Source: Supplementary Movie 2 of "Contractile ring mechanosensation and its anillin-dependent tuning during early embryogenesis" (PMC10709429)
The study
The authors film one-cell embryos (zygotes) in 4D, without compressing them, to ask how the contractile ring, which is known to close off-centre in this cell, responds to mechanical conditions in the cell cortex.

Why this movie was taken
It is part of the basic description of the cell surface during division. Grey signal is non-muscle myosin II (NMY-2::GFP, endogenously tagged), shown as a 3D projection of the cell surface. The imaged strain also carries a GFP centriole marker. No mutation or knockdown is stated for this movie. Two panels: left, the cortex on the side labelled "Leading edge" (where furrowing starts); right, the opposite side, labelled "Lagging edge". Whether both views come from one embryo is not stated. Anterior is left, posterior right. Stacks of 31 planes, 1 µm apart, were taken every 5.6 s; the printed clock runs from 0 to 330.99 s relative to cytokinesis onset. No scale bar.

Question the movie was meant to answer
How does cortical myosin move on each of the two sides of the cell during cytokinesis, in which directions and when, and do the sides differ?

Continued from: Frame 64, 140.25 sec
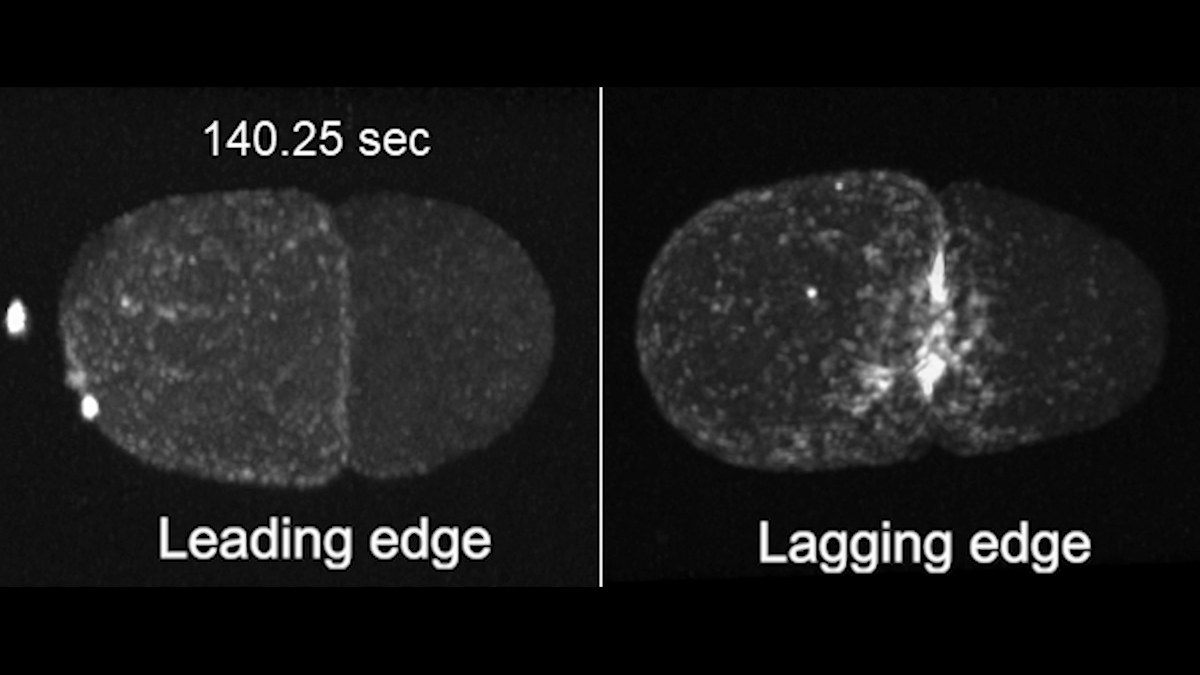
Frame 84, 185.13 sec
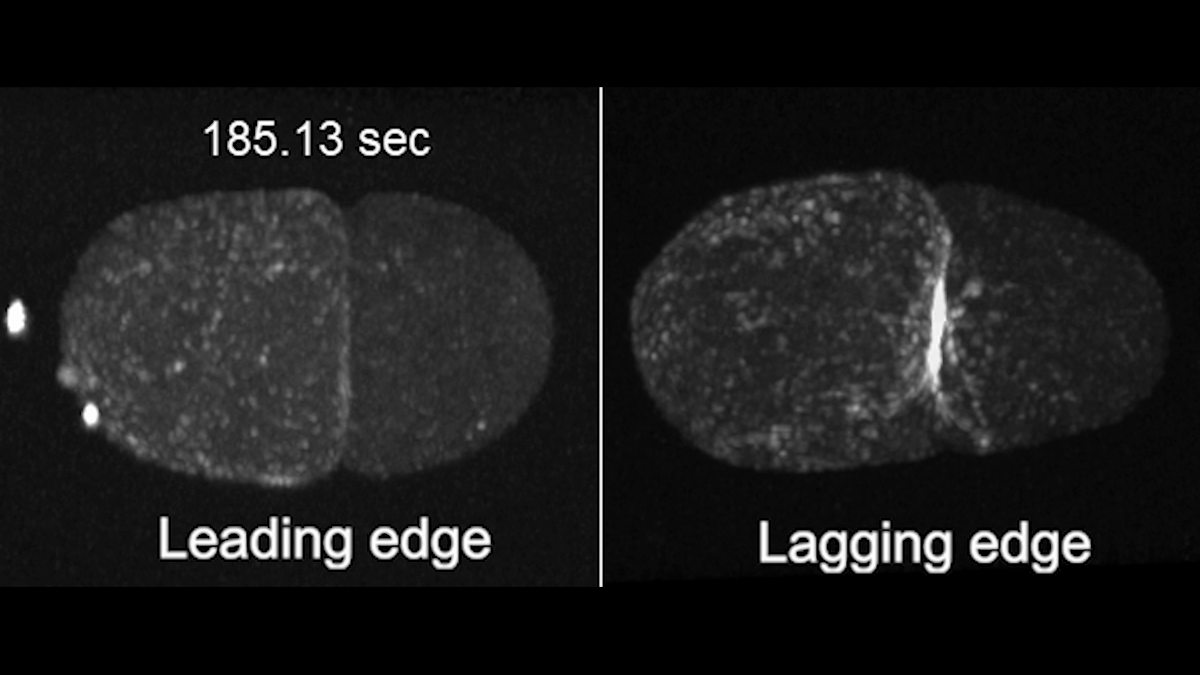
The lagging cortex now behaves as the leading one did about 90 s earlier: it compacts into a furrow line while cortex flows in from both sides. From about 146 s the anterior cortex moves posteriorly and the posterior cortex anteriorly, each at nearly 1% of embryo length per 5.6 s, about half the leading side's peak. Between about 146 and 157 s two bright segments and the loose clusters between them become one thin, continuous line. In other work, too, flow is faster on the leading side early and on the lagging side late (PMC6063732). The line then shortens by about a quarter from its span at 140 s, as expected if the ring closes toward this surface.

The anterior myosin patch moves partway toward the line as it frays and fades, so inflow and disassembly both clear it. By 179 s, strands fan from one end onto both daughter surfaces, perhaps actomyosin or membrane folds aligned by the ring's pull. A dot farther forward drifts posteriorly by about 3% of embryo length from 146 to 174 s, so the anterior flow is broad but weakens away from the line.

The leading surface keeps only its faint boundary, and its anterior cortex drifts slowly back toward the anterior pole, perhaps as tension from the departed furrow relaxes or the new cell reshapes.

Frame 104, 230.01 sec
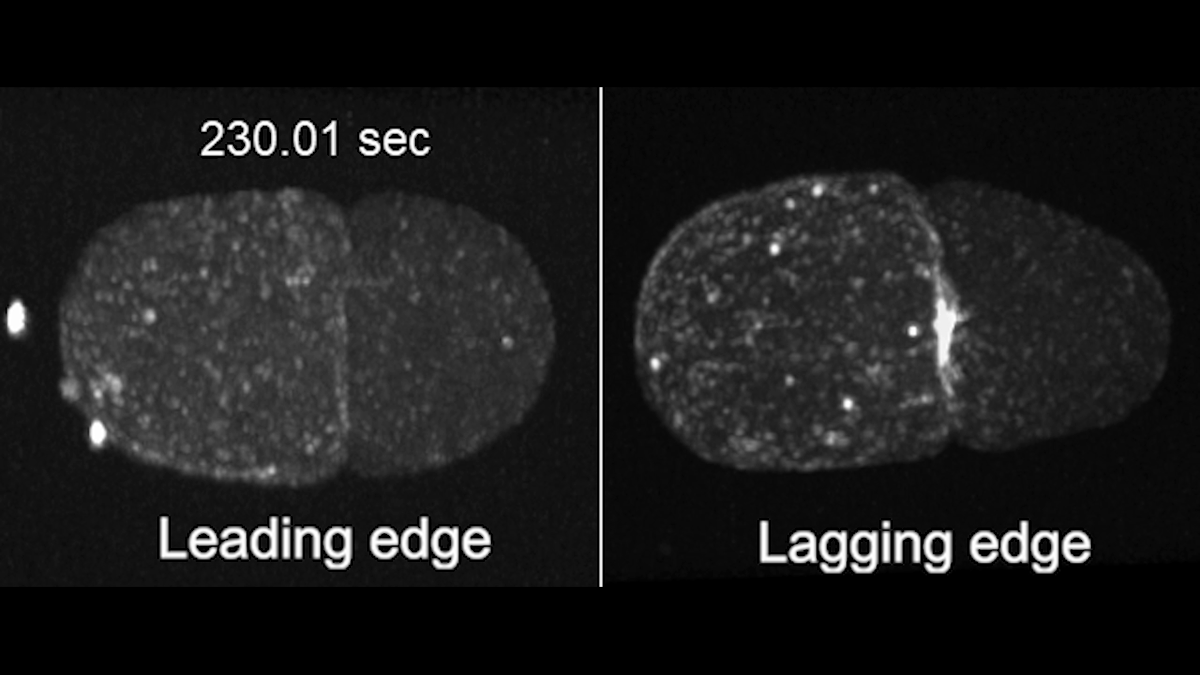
The lagging part of the ring is nearing the end of its closure while the posterior cortex keeps streaming into it. Its compact myosin line shortens from both ends, losing roughly another third of its length over 45 s but staying bright at this surface. That fits an off-centre ring shrinking toward the lagging side, with the remaining myosin concentrated in a smaller arc. The strands fanning from its ends thin and largely fade, so they were probably transient, perhaps actomyosin or folds aligned by tension.

Flow on the lagging side has become one-sided. The posterior cortex still moves anteriorly at nearly 1% of embryo length per 5.6 s, over much of that half rather than only next to the line; one bright cluster rides it between about 202 and 213 s and has apparently merged with the line by 224 s. The anterior inflow has faded: a pair of bright anterior dots barely moves from 202 to 213 s. Bright anterior dots become several times more numerous by about 224 s. They now outnumber one centriole pair, so not all can be centrioles.

The leading surface barely changes, as expected where the ring has left the surface, and its slow drift toward the anterior pole has stopped.

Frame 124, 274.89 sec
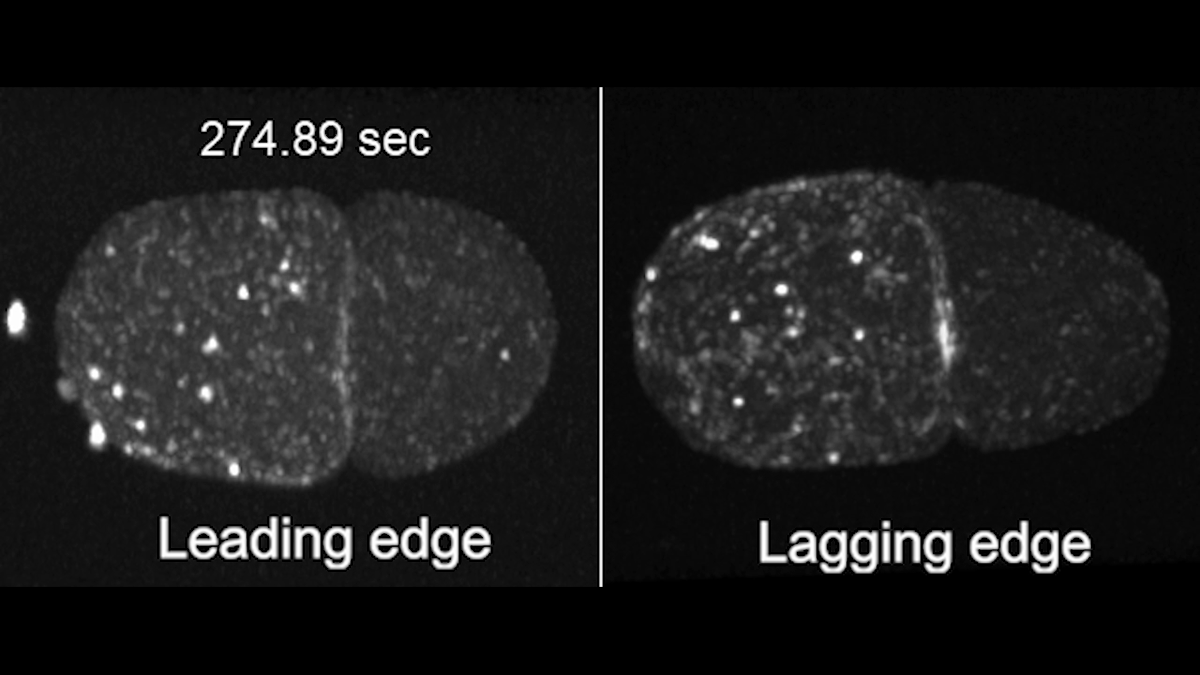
The lagging part of the ring is now losing its myosin. The line keeps most of its length until about 258 s as its side strands disappear, but the total myosin signal in and beside it falls by roughly 40% from 230 s; by 269 s the bright core has about halved in length and frayed into thin parallel strands. No myosin visibly streams away along the surface. This fits a ring at or near full closure whose actomyosin is disassembling, although myosin could also be moving inward. Faint myosin still lines the boundary between the daughters.

The posterior cortex nevertheless keeps flowing toward the lagging boundary, at about 1% of embryo length per 5.6 s, so flow has not ended with the line's brightness. On the anterior side movement is slight: a dot beside the line creeps toward it by about 3% of embryo length from 230 to 247 s, and dots farther forward scarcely move.

Bright round dots multiply and brighten further over the anterior daughter in both views, most strongly between 258 and 275 s, while the posterior daughter gains almost none. This fits the anterior daughter's richer myosin, if the dots are myosin clusters; vesicles remain possible. On the lagging side they largely form where they are seen.

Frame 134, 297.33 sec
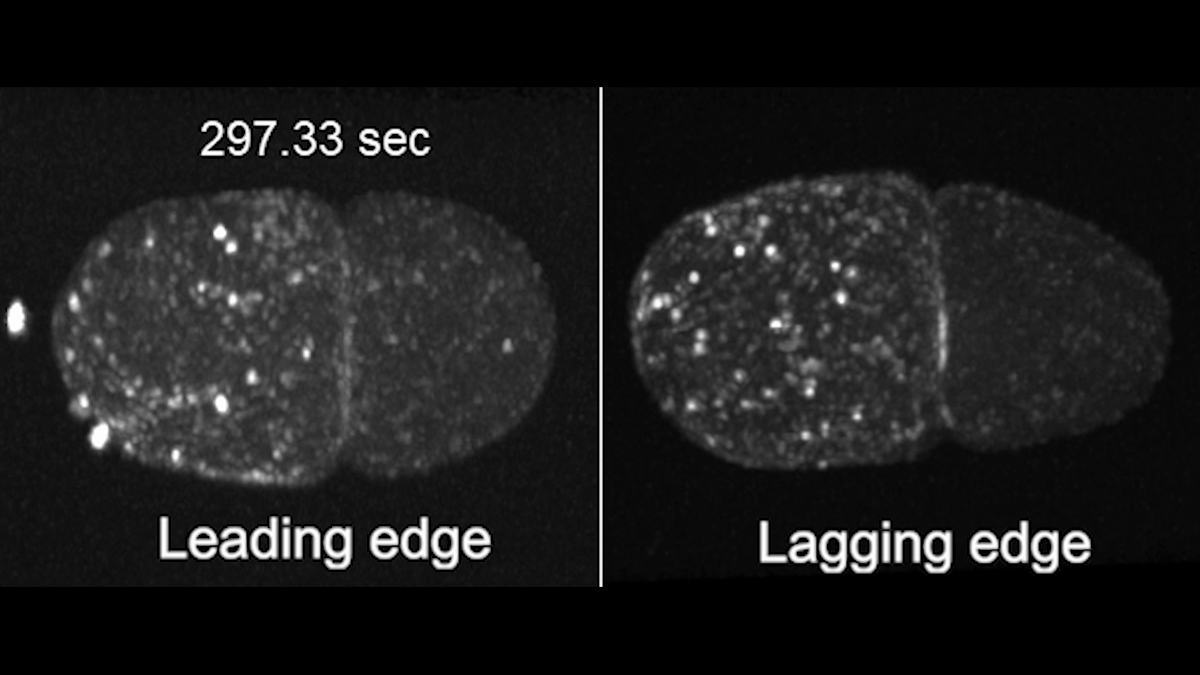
The anterior daughter is rebuilding a cortex rich in myosin while the lagging part of the ring keeps running down. On the lagging side, the frayed strands regather into one compact segment that stays bright until about 292 s, then dims abruptly by 297 s, so its decline is not steady. The posterior cortex on this side still moves toward the boundary, now slowing. The leading boundary stays faint.

Finer myosin clusters brighten across the anterior daughter in both views, while the posterior daughter remains sparse. This difference suggests that the two cells have inherited distinct cortical contractility. On the leading side, clusters gather near one flank, forming an elongated band by 297 s, perhaps a local patch of new assembly.

Bright dots there brighten and fade nearly in place: one near the anterior pole persists from 280 to 291 s, then dims without travelling. Such turnover suggests local pulses of assembly, like the RhoA-driven pulses of myosin foci described earlier in the zygote (PMC5354522), although vesicles remain possible. The anterior daughter shows no clear sustained flow toward the boundary on either side.

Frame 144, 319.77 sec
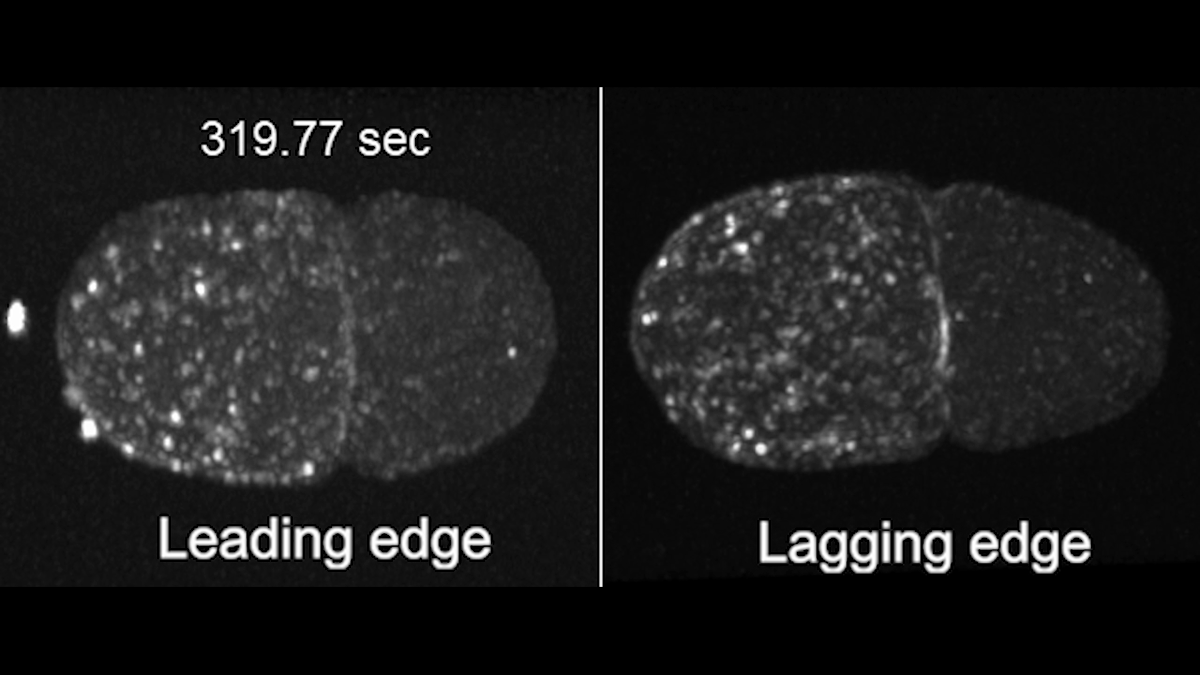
The anterior daughter keeps reorganising its myosin cortex from coarse clusters into a finer, more evenly spread network. On the leading side, the elongated band near one flank breaks up by about 303-309 s, so it was a transient patch. The brightest dots then dim mostly between 314 and 320 s as small clusters fill the space between them. The lagging side becomes similarly dense. Local turnover probably drives this, since one leading dot stays almost fixed from 303 to 320 s while brightening and fading.

Several other leading dots creep posteriorly by a few percent of the embryo's length over about 11-22 s, and the faint texture of the posterior daughter drifts slowly toward the boundary in both views. This is weak cortical drift or slight cell reshaping, far short of the earlier inflow.

The lagging boundary keeps a myosin segment that recovers slightly by 314-320 s but remains well below its brightness before 297 s. It may now be residual ring material or myosin at the new cell-cell contact. The posterior daughter remains myosin-poor, with only isolated dots.

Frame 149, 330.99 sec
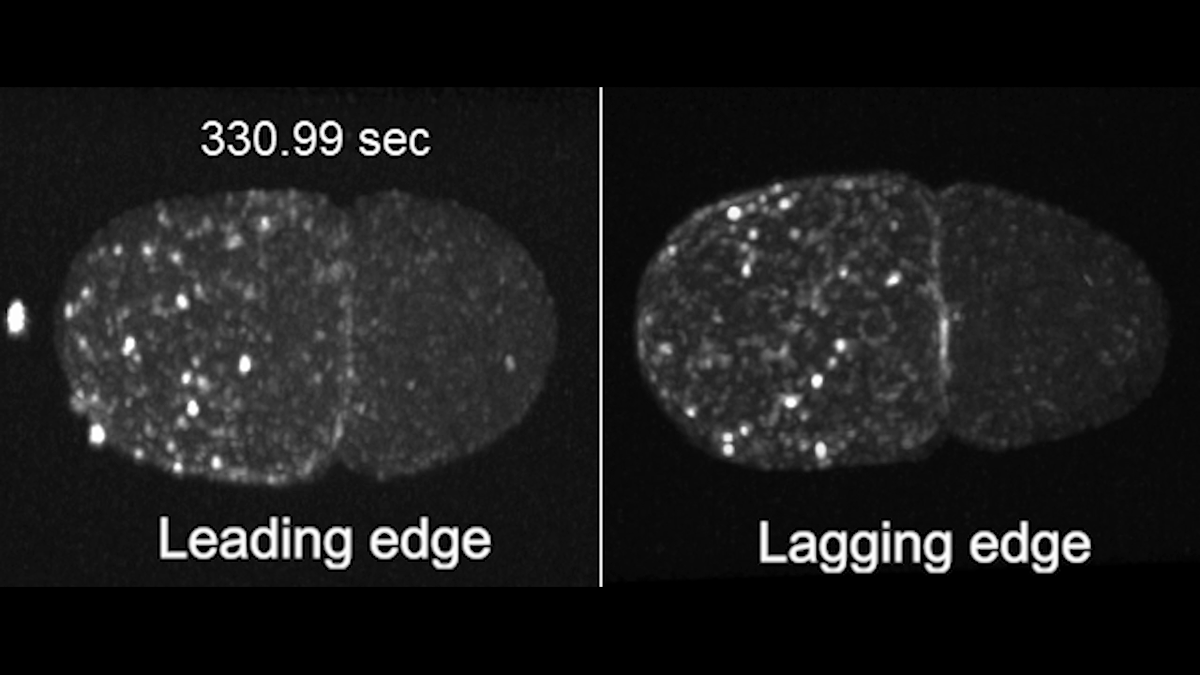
The anterior daughter concentrates its cortical signal again into brighter foci on both sides, while the finer clusters between them dim slightly. The even network I described at 320 s was therefore a passing state. On the leading side, a faint spot brightens strongly by 325 s almost in place, and nearby one bright dot fades as its neighbour strengthens. A row of lagging dots also brightens without travelling. Local assembly and turnover, perhaps pulsatile, fit this better than directed flow, though some foci may be vesicles. The posterior daughter stays sparse, and its brightest leading-side dot fades.

The lagging boundary keeps its modest myosin segment, while the leading boundary remains faint.

Over the whole movie, both sides first flowed anteriorly at and behind the equator. The leading cortex then furrowed and drew in cortex from both sides at about 50-115 s. The lagging cortex stopped its anterior drift at about 67 s, gathered circumferentially toward its middle, and converged along the long axis only from about 146 s, with posterior inflow lasting to about 290 s. If these are different embryos, part of that contrast could be individual variation.

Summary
The zygote divides by contracting an actomyosin ring assembled in its cortex, a connected layer in which local contraction can pull on neighbouring material. At 0 s, myosin forms a broad, clustered equatorial belt on both sides, and the equatorial and posterior cortex flows toward the anterior. The leading cortex compacts first, mostly from 39 to 67 s, into a thin furrow line. From about 50 s, cortex flows into it from both anterior and posterior sides, and the line fades by about 123 s, probably because the ring ingresses beyond the imaged surface. The lagging belt stops drifting anteriorly at about 67 s and stays broad while notches deepen at its margins and clusters move circumferentially toward its middle. Bright segments grow inward from the notches by 118 s and join into one line at about 146-157 s, when cortex also converges from both sides. This line shortens until about 230 s, as expected if the ring closes off-centre toward this side, then loses most of its myosin. Bright foci increase on the anterior daughter from about 220-235 s, most strongly at 258-275 s, with local turnover more evident than flow. The posterior daughter stays myosin-poor, consistent with inherited polarity.

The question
The movie answers it: the sides differ in timing, direction and speed. From 0 to about 50 s both sides flow anteriorly at and behind the equator, the lagging side somewhat faster (about 0.1-0.2% of embryo length per second) and until about 67 s. On the leading side, flow then converges on the furrow from both directions, peaking at about 84-100 s near 0.3-0.4% of embryo length per second; the anterior part fades by about 140 s and then reverses weakly. On the lagging side, long-axis flow is weak at about 67-140 s, when motion is mainly circumferential, from the flanks toward the middle. It converges from both sides at about 146-185 s, at roughly half the leading peak, and then persists mainly from the posterior until about 290 s. This agrees with earlier flow maps of the zygote (PMC6063732). Recruitment and disassembly also change the pattern, and inward folding of the flanks contributes to the apparent circumferential motion. The differently shaped outlines suggest different embryos, so individual variation remains possible.

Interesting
First, bright foci multiply on the anterior daughter from about 220-235 s onward, but hardly on the posterior one. They could be pulsed myosin assemblies or vesicles. I am confident of the asymmetry, but unsure of their identity. Faster imaging with RhoA-activity, actin and membrane markers, in wild-type and polarity-defective embryos, would test this.

Second, the lagging line forms from its flanks toward the middle as clusters move circumferentially the same way. The already furrowed part of the ring might pull on and compact the next stretch. I am fairly confident of the pattern, but not the cause. Laser cuts beside the advancing segments should delay compaction if tension drives it.

Third, posterior cortex keeps flowing toward the lagging boundary until about 290 s, although the line there has been losing myosin since about 230 s; its last bright segment dims by 297 s and recovers only slightly. Residual ring tension or reshaping of the posterior daughter could drive this flow. The motion is clear; its cause is a guess. Cutting the cortex beside the late boundary, with membrane and midbody markers, could distinguish them.

